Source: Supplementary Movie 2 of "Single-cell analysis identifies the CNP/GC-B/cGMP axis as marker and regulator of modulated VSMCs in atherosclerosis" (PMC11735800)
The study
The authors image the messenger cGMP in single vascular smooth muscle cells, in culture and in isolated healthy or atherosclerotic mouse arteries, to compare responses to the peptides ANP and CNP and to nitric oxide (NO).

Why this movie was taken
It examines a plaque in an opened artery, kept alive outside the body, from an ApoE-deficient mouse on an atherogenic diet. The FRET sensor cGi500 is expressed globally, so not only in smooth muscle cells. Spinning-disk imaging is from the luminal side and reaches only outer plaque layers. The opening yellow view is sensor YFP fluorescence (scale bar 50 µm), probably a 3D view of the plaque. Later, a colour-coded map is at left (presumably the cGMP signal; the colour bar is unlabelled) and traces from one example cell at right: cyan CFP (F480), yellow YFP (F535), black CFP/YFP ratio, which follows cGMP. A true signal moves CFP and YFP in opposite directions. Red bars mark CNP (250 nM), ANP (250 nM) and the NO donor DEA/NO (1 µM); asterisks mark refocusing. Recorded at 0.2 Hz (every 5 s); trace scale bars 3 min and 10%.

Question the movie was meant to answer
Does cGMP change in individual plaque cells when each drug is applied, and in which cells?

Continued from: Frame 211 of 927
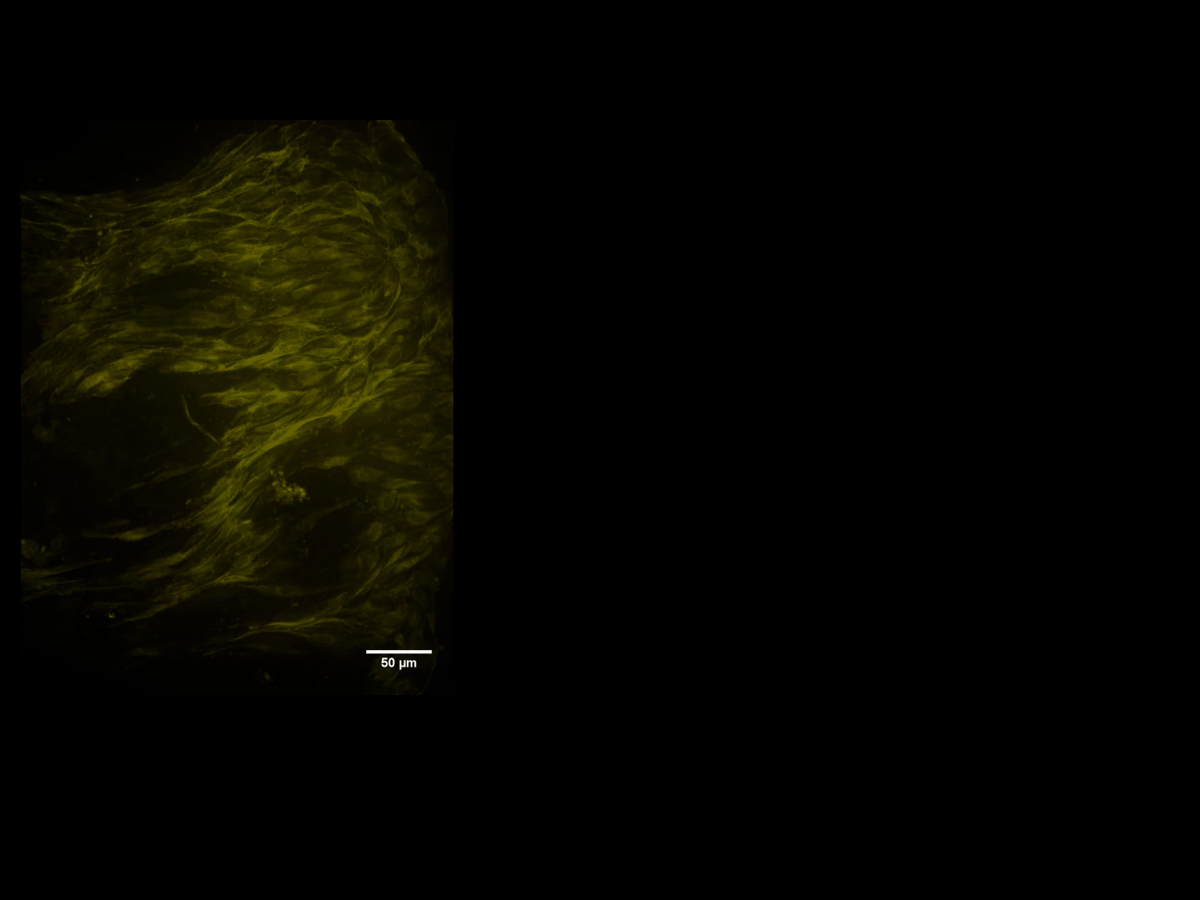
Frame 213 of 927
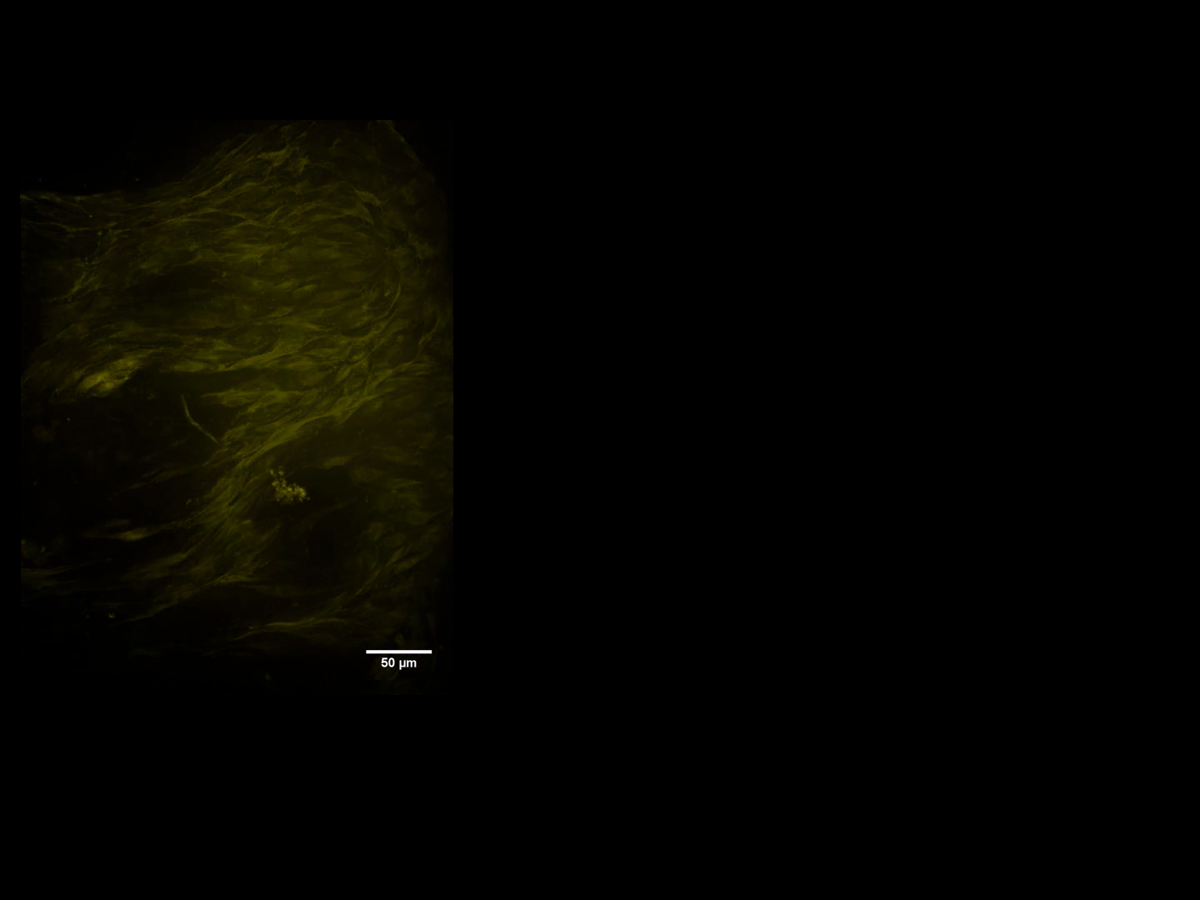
The plaque cells show no visible biological response: sensor YFP falls further in most cells over two movie frames, while every spindle, gap and process keeps its shape and place. Contraction would shift or shorten the cells, and cGMP binding would lower YFP only modestly, so this is still most likely a change in how the stack is displayed.

The fading is uneven, however. The packed spindles dim most, while the granular cluster, a clump of plump cells at the edge of the cell-poor area and the lone process hold their signal better. These structures may share a depth that differs from the spindles', which is compatible with two cell levels but cannot by itself prove them. The cluster's compact, grainy signal could also include autofluorescence from lipid pigment, as seen in foam cells of other plaques, rather than sensor alone. If so, it would not report cGMP.

No cyclase has been tested yet.

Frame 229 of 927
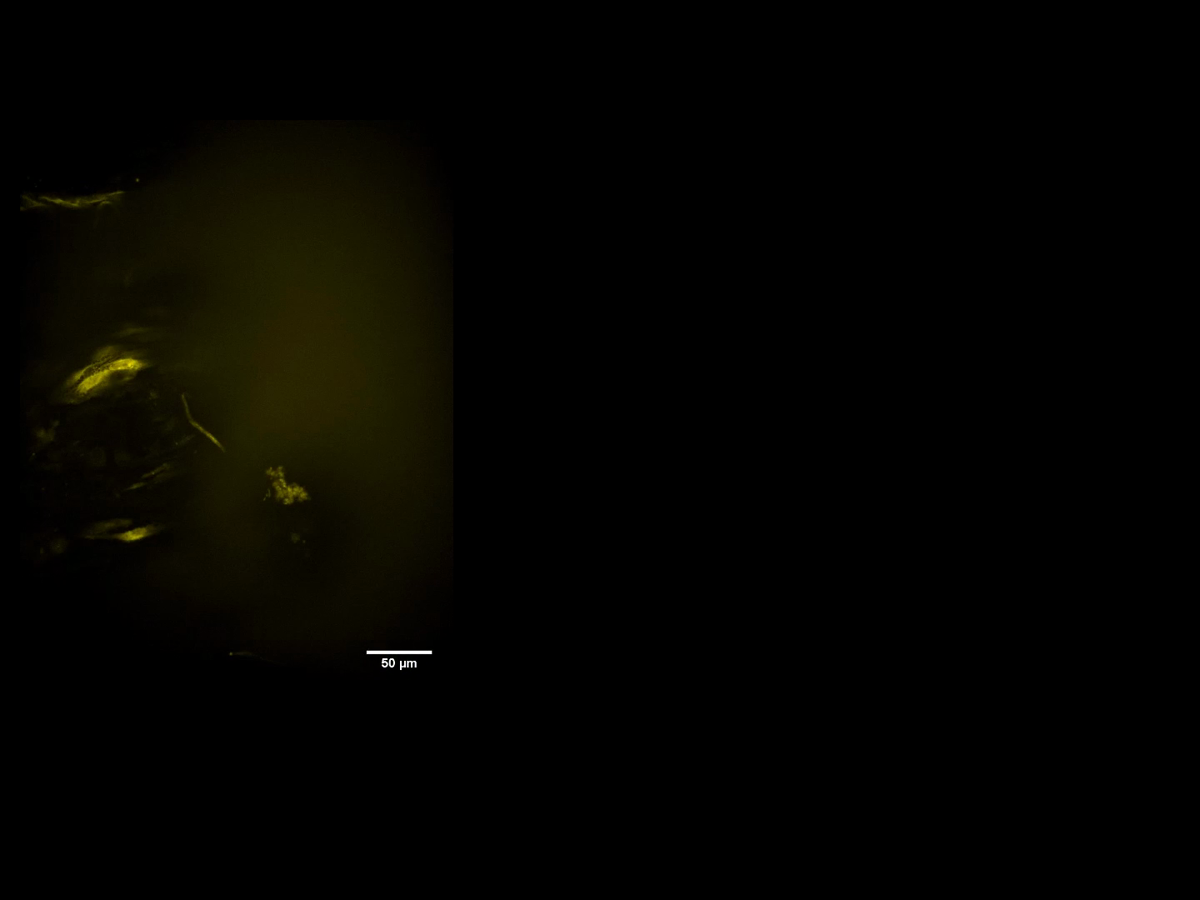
The spindle cells have not lost sensor or responded to cGMP. The view has apparently switched from the whole stack to thin sections stepping through it, so the packed spindles now lie out of focus and give only a smooth haze. Meanwhile the plump-cell clump, the lone process, the granular cluster and a thin strand at the tissue margin are sharp, which shows that they occupy a different depth from the spindle mass. This supports the two-level picture more strongly than the turns did, and it explains the uneven fading just before.

As the focus advances, the clump brightens and broadens, and slender cells sharpen near the process, so that level is itself several sections thick. A dark slit inside the clump could be a nucleus, since cGi500 is mainly cytosolic, or a border between cells. The cluster stays grainy, consistent with lipid-laden cells or debris, and its identity remains open.

The stepping direction is not shown, so these cells could be either luminal or deeper. No drug has been tested yet.

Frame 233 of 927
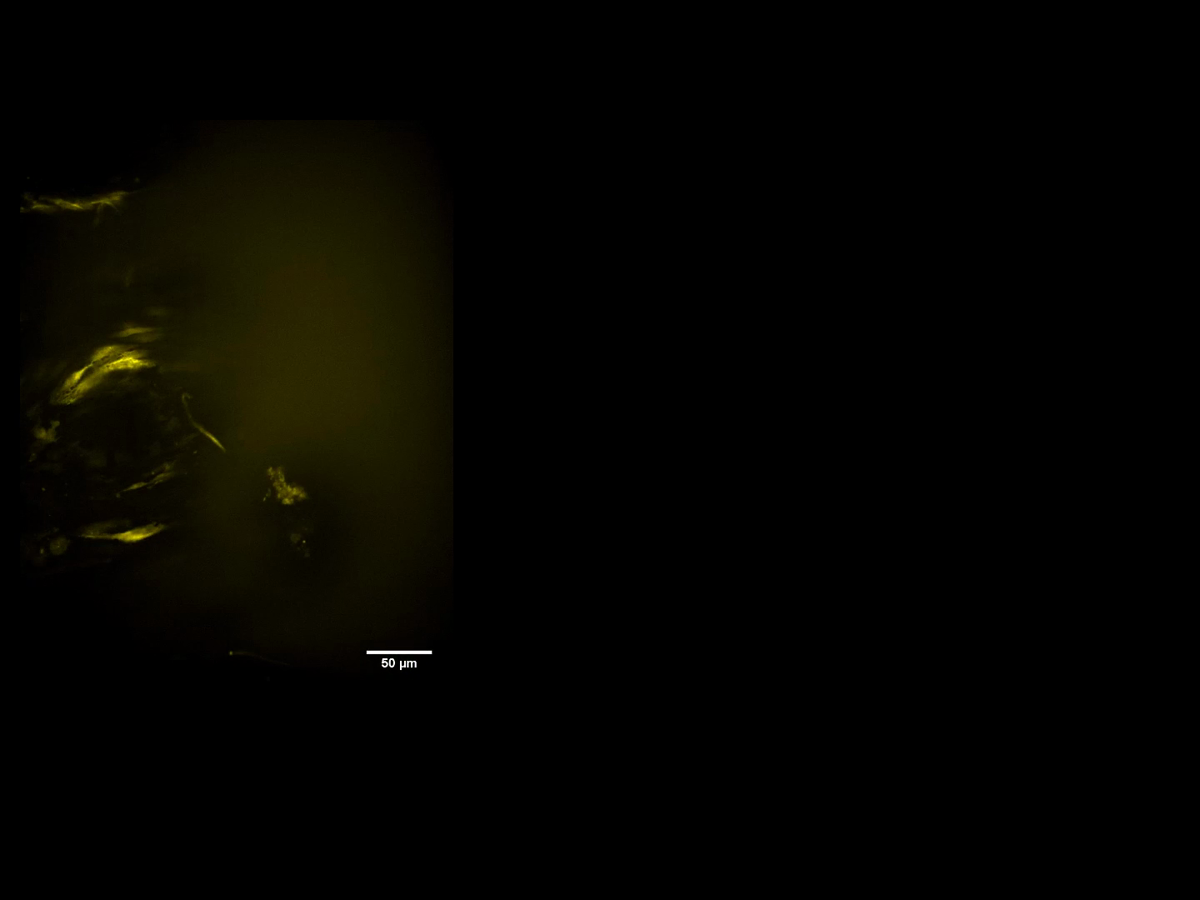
The plaque cells are not responding to a drug; the section has moved slightly in depth, and the plump-cell clump now resolves into at least two elongated cells lying side by side. The dark slit continues between them as a long, narrow cleft, so it is more likely a cell border than the nucleus I suggested.

Small, round, sensor-free spots line this cleft and dot the adjoining cytoplasm. Because cGi500 fills the cytosol, these could be lipid droplets or vacuoles that exclude it. Lipid-loaded smooth muscle-derived cells and macrophages are both known in plaques, so this would fit foamy cells, but it needs a lipid or lineage marker.

Near the lower border of the cell-poor area, another cell shows tapered ends and spans roughly 60 µm, resembling a spindle. Thus this level also contains elongated cells, not just oval ones. The packed spindle mass remains a haze, still at another depth.

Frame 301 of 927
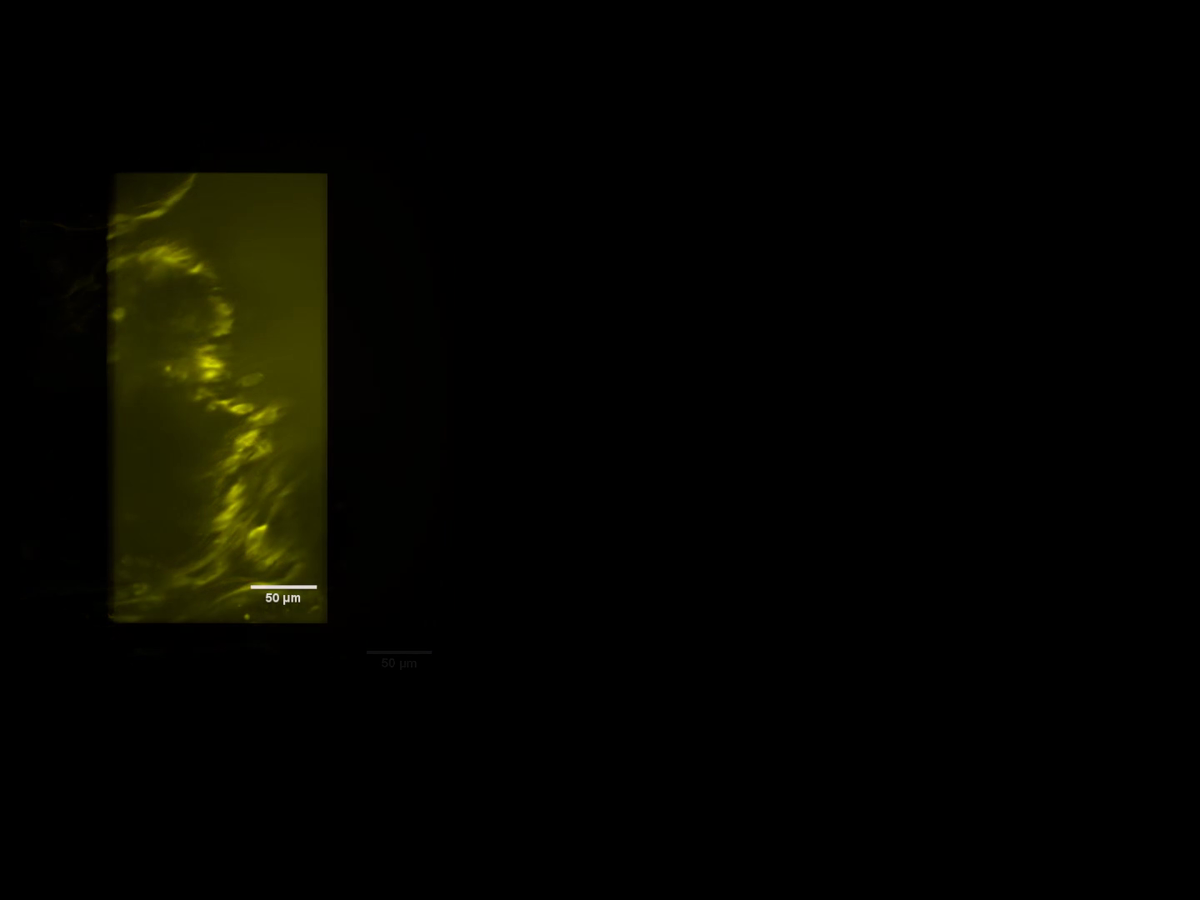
The plaque cells show no drug response yet, but the continued stepping suggests that they form a curved wall around a cell-poor interior. The side-by-side elongated cells give way, section by section, to a cell band whose border moves outward and finally becomes a bright, arched rim. Such widening contours fit a mound of matrix or lipid covered by cells, probably cap-like if the focus is moving away from the lumen. The two separate levels I proposed may therefore be parts of one folded wall. Outside the rim there is only haze to the last section, so the stepping stops before it reaches the packed spindles there. A few dim, round cells inside the rim could be foam cells, but need a marker.

The lone process disappears, while grainy signal persists through several sections, so the cluster has real depth.

The view then fades to a cropped, hazier field containing the same stepped row of cells, probably the plane chosen for the drug test. Its plump profiles may be spindles cut obliquely, so shape here is a weak guide to cell type.

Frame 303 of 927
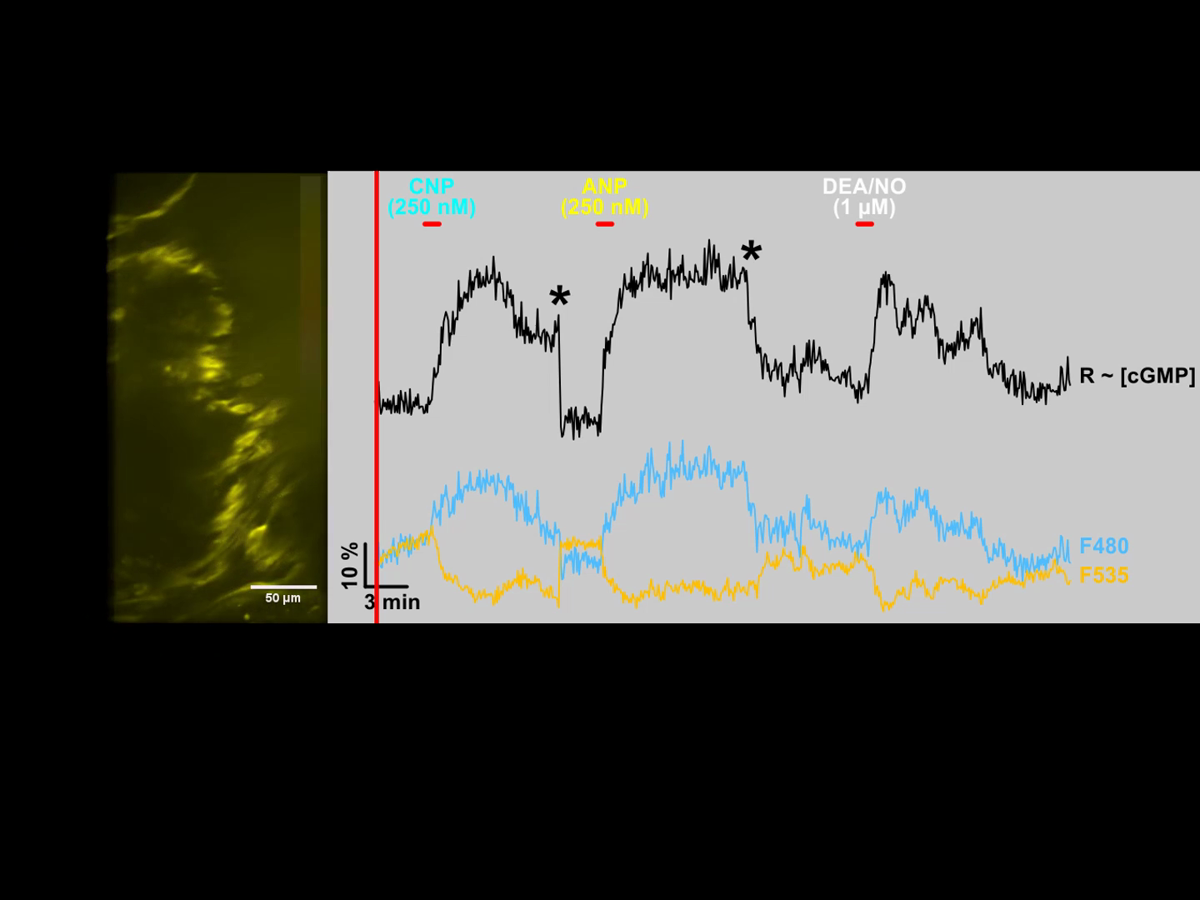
The plaque cells are still at baseline, because the playback line stands at the start, before CNP. The full trace is already drawn, however, and it shows that one example cell can raise cGMP by all three routes. CFP rises as YFP falls after CNP, ANP and DEA/NO, so these are true FRET changes, whereas the shared upward drift before CNP leaves the ratio flat.

The ratio climbs roughly 30% over about 4 minutes after CNP, slightly more and faster after ANP, with a long plateau, and within about 1–2 minutes after NO, then declines in steps. This implies working GC-B, GC-A and soluble cyclase in one cell, unless neighbours contribute signal. NO's brevity probably reflects short-lived donor plus phosphodiesterase activity. Similar peaks may partly reflect sensor saturation.

The abrupt falls at both asterisks coincide with refocusing, so they cannot time cGMP removal. The example cell's location and identity are not shown.

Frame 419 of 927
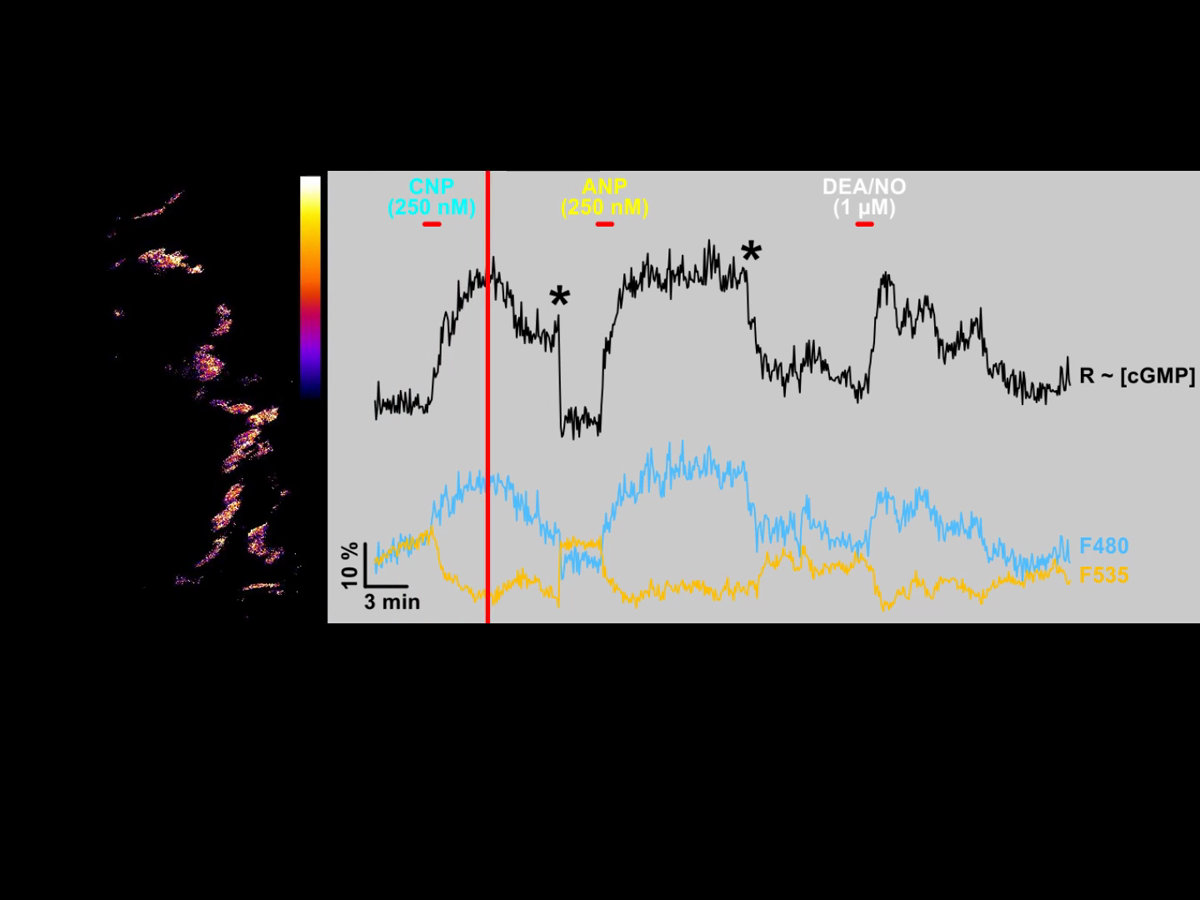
Plaque cells in many parts of the curved wall now raise cGMP after CNP, most likely through GC-B. The ratio map stays low until CNP arrives, apart from slight warming in the stepped row of cells. It then climbs strongly in that row and along the arched rim. In the example cell, about two-thirds of the rise comes within roughly a minute, then slows to a peak near four minutes. CFP rises as YFP falls, so this is true FRET.

The cells are not uniform. Much of the stepped row, the rounded clump and the thin marginal strand reach half their rise at about the same time, but the arch follows roughly half a minute later and ends among the highest. The clump's rise is smaller and patchy, and the strand's is about as large as the clump's. GC-B level, phosphodiesterase activity or peptide access could each explain these differences.

cGMP keeps rising after the CNP bar ends, probably because peptide lingers in the tissue or on receptors. The apparent shrinking of cells is probably YFP loss dropping pixels below the map's threshold, not contraction.

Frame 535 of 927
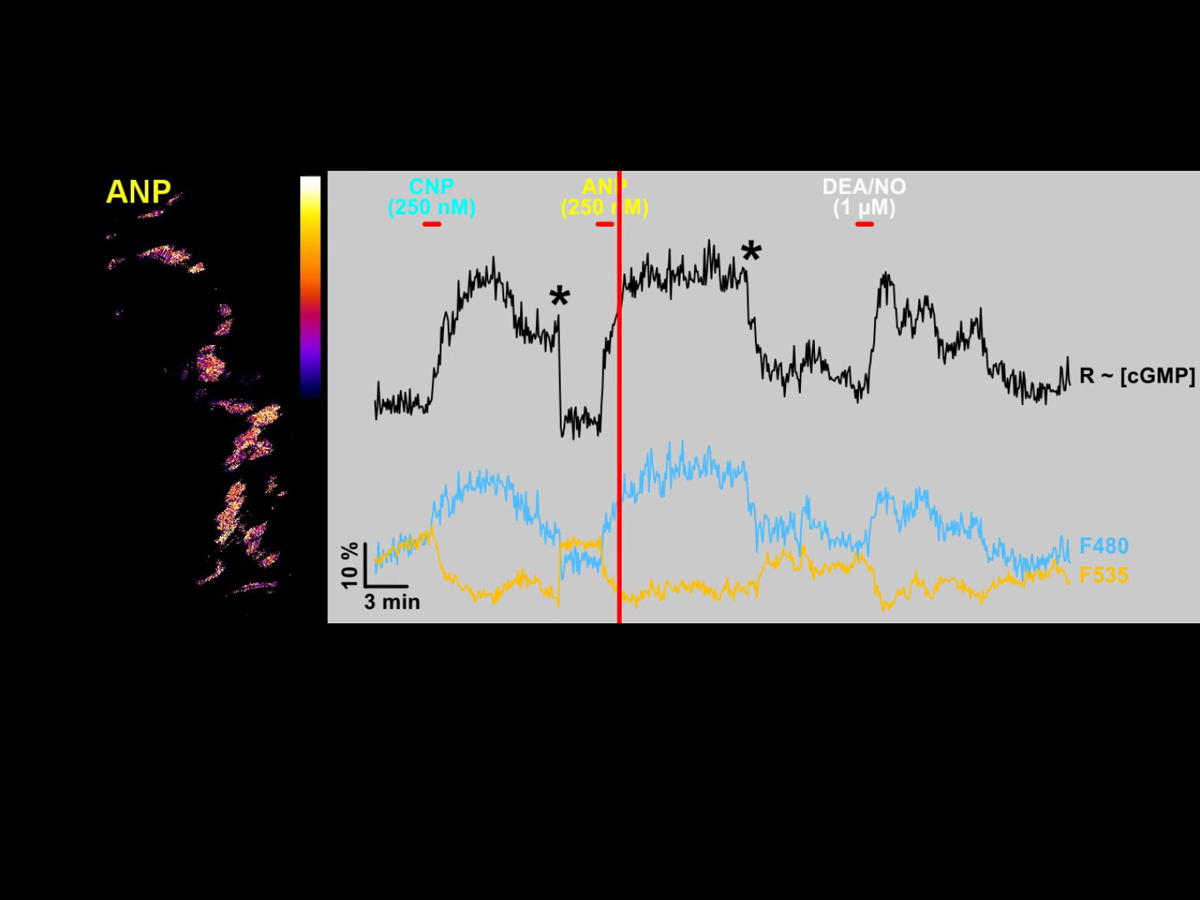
Plaque cells are making cGMP again, now in response to ANP and most likely through GC-A. The CNP response has gone, and the map shows low cGMP in almost every cell until ANP arrives. In the example cell, CFP then rises as YFP falls, and the ratio covers more than four-fifths of its climb within about 1.5 minutes, a little faster than with CNP.

The stepped row, arched rim, rounded clump and marginal strand all respond again, so many of the same cells probably carry both GC-B and GC-A. Row, clump and strand rise almost together, the clump further at first than with CNP and the strand at least as strongly as the clump. The arch again trails, by about 20 seconds, and is still climbing, which fits slower peptide access there.

The partial decline before refocusing, with CFP falling and YFP recovering slightly, fits phosphodiesterases breaking down cGMP as CNP washes out. Then both signals sag together, indicating focal drift. Cells kept thinning as cGMP fell and filled out after refocusing, so drift, more than the YFP loss I suggested, probably explains their shrinking. At refocusing every region drops at once, CFP falling while YFP jumps. cGMP may already have been cleared, hidden by drift or an unrecorded pause, so the step cannot time clearance.

